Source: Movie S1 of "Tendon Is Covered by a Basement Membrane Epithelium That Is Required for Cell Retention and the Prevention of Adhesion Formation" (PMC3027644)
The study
The authors ask how fibrous adhesions form between an injured tendon and the tissues around it. They embed excised tendons in fibrin gels, which mimic the clot that forms at an injury, and compare the behaviour of cells at intact and damaged tendon surfaces.

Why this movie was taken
It follows a tendon given a 50% tenotomy (cut partly through) before being embedded in fibrin. The tendon is ex vivo, most likely from mouse; the text does not restate the species for this movie. It is a single greyscale time-lapse view that looks like transmitted light, with no fluorescent marker mentioned. The tendon is the dark mass on the right, and the injury site is the V-shaped cut at its edge; the paler area is the surrounding gel. The caption mentions 5 days of incubation in fibrin, but does not make clear whether the movie spans all of it. No clock, frame interval or scale bar is given.

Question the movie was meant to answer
What happens over time at the cut, along the neighbouring tendon edge and in the surrounding gel?

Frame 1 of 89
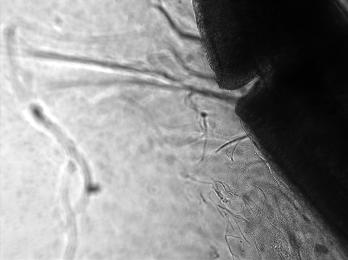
A tendon is mostly tightly packed, parallel collagen I fibres, too dense here to pass light, with tenocytes in rows between them and a thin cellular covering, the epitenon, around the outside. That smooth surface normally lets the tendon glide and separates its interior from neighbouring tissue. The partial tenotomy breaches both covering and fibres, so the V-shaped cut exposes the core directly to fibrin, the provisional matrix of a clot. In other wounds, fibroblasts grip fibrin through integrins, pull on it, degrade it locally and migrate in. The experiment asks whether cells leave through the cut, the intact surface, or both, a plausible first step toward an adhesion.

At this point the tendon shows no clear outgrowth. The notch is open, its lips are sharp, and the uncut edge on either side is well defined. I see no convincing spindle-shaped cells in the gel. The long strands running out from the mouth of the cut are far longer than single cells and are probably frayed collagen bundles or torn sheath. The finely lined film along the edge below the cut may be loose surface tissue or creased gel; cells within it cannot be excluded. Any resident cells inside the tendon are hidden by its opacity.

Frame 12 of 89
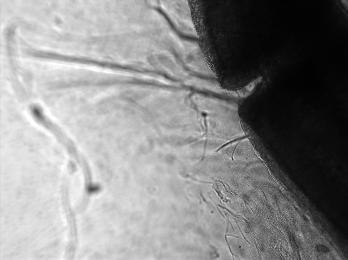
The tendon's surface layer appears to be loosening or thickening before any clear outgrowth into the fibrin. Along the uncut edge above the notch, the grainy translucent rim has widened slightly outward. Below it, the opaque core has drawn back a little, exposing a paler band beneath the surface line. These changes build gradually while strands in the gel stay almost fixed, so whole-field drift is unlikely. Epitenon cells may be rounding up, loosening their contacts or beginning to multiply, but swelling of the matrix or a slight roll of the tendon could look the same.

The cut has opened slightly as its lower lip recedes, probably through passive relaxation of severed, previously tensioned collagen rather than repair. Fine lines now cross the notch near the upper lip. They could be early cell protrusions or loose fibrils, and I cannot tell which. I see no definite cells migrating into the gel, so the surface is changing before there is evidence of invasion.

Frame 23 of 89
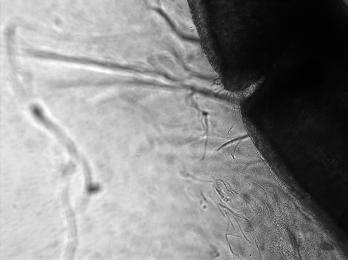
Cells now appear to be leaving the tendon first at the cut. A fringe of fine spikes builds on the upper lip and lengthens steadily into the fibrin at the mouth of the notch. Such gradual, directed growth supports reading the fine lines noted earlier there as early protrusions, and is hard to explain by loose fibrils. These are probably fibroblast-like cells gripping fibrin through integrins and extending along it, though their origin, epitenon or exposed core, is hidden. The cleft itself turns greyer and grainier, suggesting cells are also gathering between the cut faces.

The uncut edge responds more modestly: its grainy rim continues to broaden above the notch and now shows just below it, without a comparable fringe. A few short, thin lines appear in the gel beside the stray strands near the lower lip, possibly the first separate migrating cells. Far out, a blurred body beside a strand changes shape, but could be a cell or debris. The long strands hardly move, so I see no strong pulling on the gel yet.

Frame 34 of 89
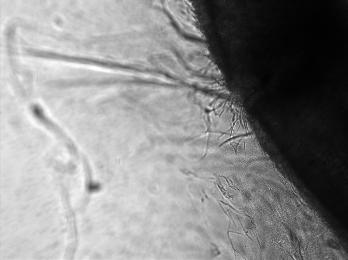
Cells now invade the fibrin in force, and the cut leads. From the mouth of the notch, spindle-shaped and forked cells extend first from both lips, then fan out in a crowded brush that reaches the stray strands below. Their steady advance and branching confirm migrating, probably fibroblast-like, cells. The uncut edge above follows in two places: single spikes emerge from the rim just above the notch, while a separate patch beyond the thick strand, far from the cut, rapidly sprouts many short processes. The stretch between them is still bare, so that distant patch is unlikely to have crept along from the wound, although cells arriving from beyond the field cannot be excluded. Below the cut, the edge roughens late in the interval but has no comparable fringe.

Meanwhile the cleft narrows, darkens and almost disappears, leaving a nearly continuous tendon outline. Cells may be filling it and drawing the lips together, but a slow roll or swelling of the tendon could also hide it; this is not evidence that collagen has rejoined. Strands and cell-free gel below the cut shift toward the tendon, less with distance, while far strands barely move. That could be the first cell traction on the gel, or gel carried along by the lower tendon edge, which recedes at the same time.

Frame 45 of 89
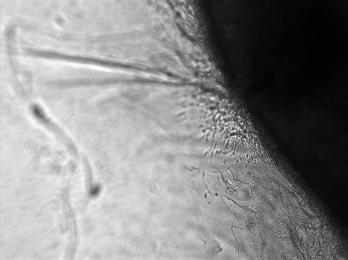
The outgrowth changes from scattered pioneers into a dense cell population. Cells first fill the gaps between the earlier forked processes next to the cut. The crowded front then pushes outward past the stray strands, with many short processes pointing away from the tendon. This spread from the tendon suggests sustained emigration along fibrin; division probably adds cells, but I cannot identify mitoses.

The uncut edge above catches up. Its distant patch and the spikes nearer the notch grow toward each other, fill the bare stretch and merge with the outgrowth at the wound as a broad band around the nearby strands. Intact-looking surface here is therefore probably a cell source in its own right.

Below the cut, two things happen at once. Wound cells begin to extend along the edge, while its far stretch becomes densely grainy and a dark patch resting there is displaced, with a quieter stretch still in between. Surface cells there are probably becoming active locally, though they do not yet form a clear front.

The gel ahead of the cells creeps a little toward the tendon, while distant strands hold position, so any traction is graded and local. Of the small dark bodies in the gel below, at least one was already faintly present, so they need not be new arrivals; they could be rounded cells or debris. The cut itself is now hidden, leaving its repair unresolved.

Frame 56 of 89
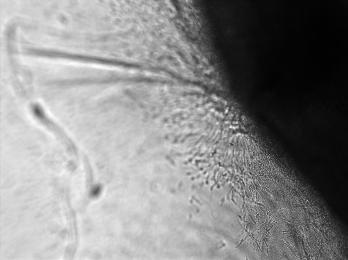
The outgrowth is now a broad invading sheet, and its advance speeds up in the second half of the interval. From the wound, the crowded front first thickens, then fans far into the fibrin. Elongated cells at its margin point mostly outward, while those behind pack into fine, nearly parallel rows. Such alignment probably reflects crowding and guidance by tensed fibrin fibres, with proliferation likely adding cells, though I see no clear divisions.

The uncut edge above keeps pace, its band spreading well outward late on. Below the cut, the film becomes densely striated from two sides: the wound front sweeps down over its upper part, while the far stretch of the edge, already grainy, stays active. This population therefore probably mixes cells that spread sideways from the wound with cells that became active locally; I cannot separate their shares. Some small bodies ahead of the front become elongated or forked, which favours cells over debris.

The inner ends of the long strands bend toward the tendon while their outer ends stay fixed. This is consistent with local cell traction, although tendon movement could contribute.

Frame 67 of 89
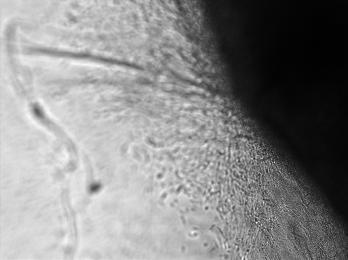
The cell sheet keeps advancing into the fibrin, but its leading margin changes character. Cells from the wound spread steadily past the inner halves of the long strands, the band from the uncut edge above reaches comparably far, and the population below thickens and widens. The two sources now form one continuous zone, with tightly packed rows near the tendon and looser cells ahead.

Late in the interval, many cells at the lower margin look rounded or curled rather than spindle-shaped, and wavy, loop-like outlines appear at the front beside the wound. Fibroblasts elsewhere digest fibrin by activating plasmin, so local gel loss may be removing the tensed fibres that kept these cells stretched. Rounding for division, or cells leaving the focal plane, could look similar.

The upper strand, previously continuous, develops a gap where cells crowd it, while its outer end stays fixed. It may have been pulled apart or digested, or merely covered. The far anchorage of the strands still shows no gel-wide contraction.

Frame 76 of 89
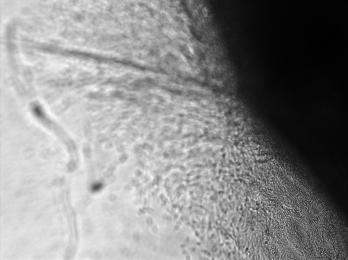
The cells keep colonising the fibrin, now filling in behind the front as well as advancing. Those from the wound close most of the open gel between the long strands, with a few small bodies strung out ahead that are probably pioneer cells. The population below fills the clear patch that held scattered curled cells, while the band from the uncut edge above becomes denser.

Along the upper strands, the cells form long, nearly parallel streams, whereas lower down they stay short and wavy. Fibrin tensed between the tendon and the strands' fixed outer ends could guide the streams.

The upper strand can again be traced to the tendon, so its earlier gap was probably cell cover or focus, not breakage. The loop-like outlines disappear within a few frames as cells occupy that area, which weakens my suggestion of gel loss there. The strand also straightens slightly as the opaque tendon edge above recedes, consistent with local tension from cells or tendon movement. The outermost strands barely shift, so gel-wide contraction remains unsupported.

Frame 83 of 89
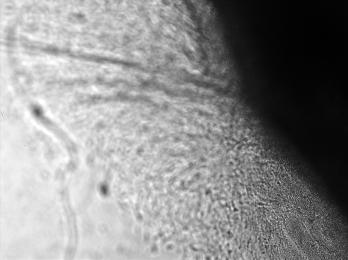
The cells now span most of the fibrin between the tendon and the outer curved strands, and those nearest the former cut are gathering into cords. Their front closes the remaining gap steadily. In the upper field, cells cross the far arched strand for the first time. Beside the lower curved strand, faint bodies also lie on its outer side, but similar blurred bodies moved there long before the front came near, so these are not clearly crossings. The population below also spreads outward and stays looser and rounder at its margin.

In the second half of the interval, the parallel streams resolve into separate dense bands that converge on the tendon near the wound, although a step in image brightness then may add to their sharpness. Cells pulling on shared fibrin may align and bundle both matrix and neighbours, a plausible start to a fibrous adhesion; new collagen cannot be seen here. The upper strand's inner half fades among these bands, through cell cover, focus or breakdown.

A small dark body ahead of the front, reached by slender cell processes just before, stretches and swings toward the tendon within about three frames, then stays near the arriving cells. Those cells may have gripped and pulled it; a moving cell could look the same. The curved strand's outer part holds position, so pulling still looks local.

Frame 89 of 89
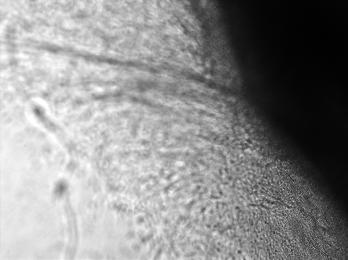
The cells keep pushing outward and reorganising, and cords still bridge the wound region and the outer fibrin. The front closes much of its last gap to the curved strand, partly obscuring the strand's middle, while in the upper field cells occupy gel on both sides of the arched strand. The cords below the upper strand sharpen, then blur slightly as they shift. The upper strand's inner half becomes traceable to the tendon again, which argues against my suggestion of breakdown, though aligned cells may contribute to that line. The opaque edge above recedes slightly, so tendon movement could also help straighten it.

The dark body ahead of the front stays put at first, then moves rapidly outward over about three frames and stops at the outer strand, well beyond where it lay before it was drawn inward. Simple recoil after cells lost their grip would not carry it so far, so it is more likely a migrating cell, or debris pushed through loosened fibrin.

Overall, the cut released cells first, the uncut edge above soon sent out its own, and the edge below became active more slowly before the wound's sheet covered it. Together they built a continuous, partly aligned tissue that could precede an adhesion. Collagen deposition and healing of the hidden cut remain unshown.

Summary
A partly cut tendon released migratory cells into fibrin, and these built a continuous tissue around the wound. With no clock, times are frame numbers. At frame 1 the cut was open and no outgrowth was clear. By frame 12 the surface rim had broadened, perhaps as covering cells loosened or multiplied. By frame 23 fine protrusions extended from the cut, and by frame 34 spindle-shaped, forked cells were invading from both lips while the uncut edge above sent out cells just above the notch and in a separate patch farther away. By frame 45 these populations had merged and hidden the cut, and the far part of the lower edge had become grainy and active; by frame 56 cells formed a broad, aligned sheet. From 67 to 76 cells advanced and filled in behind the front, and by 83 to 89 cords ran outward from the wound region while the front neared the curved strand and, in the upper field, passed the arched one. Fibroblast-like cells probably grip, pull and remodel fibrin; proliferation likely contributes, but I identified no divisions. Gel near the tendon moved toward it, increasingly less with distance, which fits local traction or a receding tendon edge. Gel-wide contraction was not seen.

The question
The movie answers partly. Cells emerge at the cut first (frame 23), then from separate parts of the uncut edge above (by 34), and populate the gel densely (45 to 89). The edge below shows no early fringe, but its far stretch becomes active around 35 to 45, before the wound's sheet fills the quieter stretch between (about 48 to 60). The cut is therefore the earliest visible source but probably not the only one. In injured mouse patellar tendon, too, the surface tissue thickens far from the defect (PMC3608582). The movie cannot show whether the cells come from epitenon or core, whether injury caused release from the uncut edge, whether some cells came from beyond the field, or whether the cut healed. It includes no uninjured tendon, and cells soon cover the notch. An adhesion also needs a second tissue and deposited matrix, neither visible here.

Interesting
First, the two uncut edges behave differently: the upper sends out long cells by frame 34, including a patch separated from the wound by bare surface, while the lower turns grainy by 45 without an early fringe. Hidden surface damage above or a restraining film below could explain this. I am fairly sure of the difference, not its cause. Staining laminin or collagen IV for covering integrity and lineage-tracing epitenon cells would test it.

Second, cords form along the path between wound and anchored strands (76 to 89), suggesting that tension guides cells. Alignment is clear, tension uncertain, and the strands may only be a contact track. Embedded beads, laser cutting of strands and myosin inhibition would separate these.

Third, the far curved strand changes before the front arrives. Blurred bodies beside it shift shape from about frame 16, and the piece carrying its dark tip looks offset from the rest by about 40. Cell processes reach the tip by 76; it swings toward them by 79, then moves rapidly outward at 85 to 87, past its starting place. Resident cells, two overlapping fibres, local fibrin loss or a cell that merely rested there could explain parts of this. Confidence is low. Labelled fibrin with a plasmin inhibitor, plus a nuclear dye, would test it.

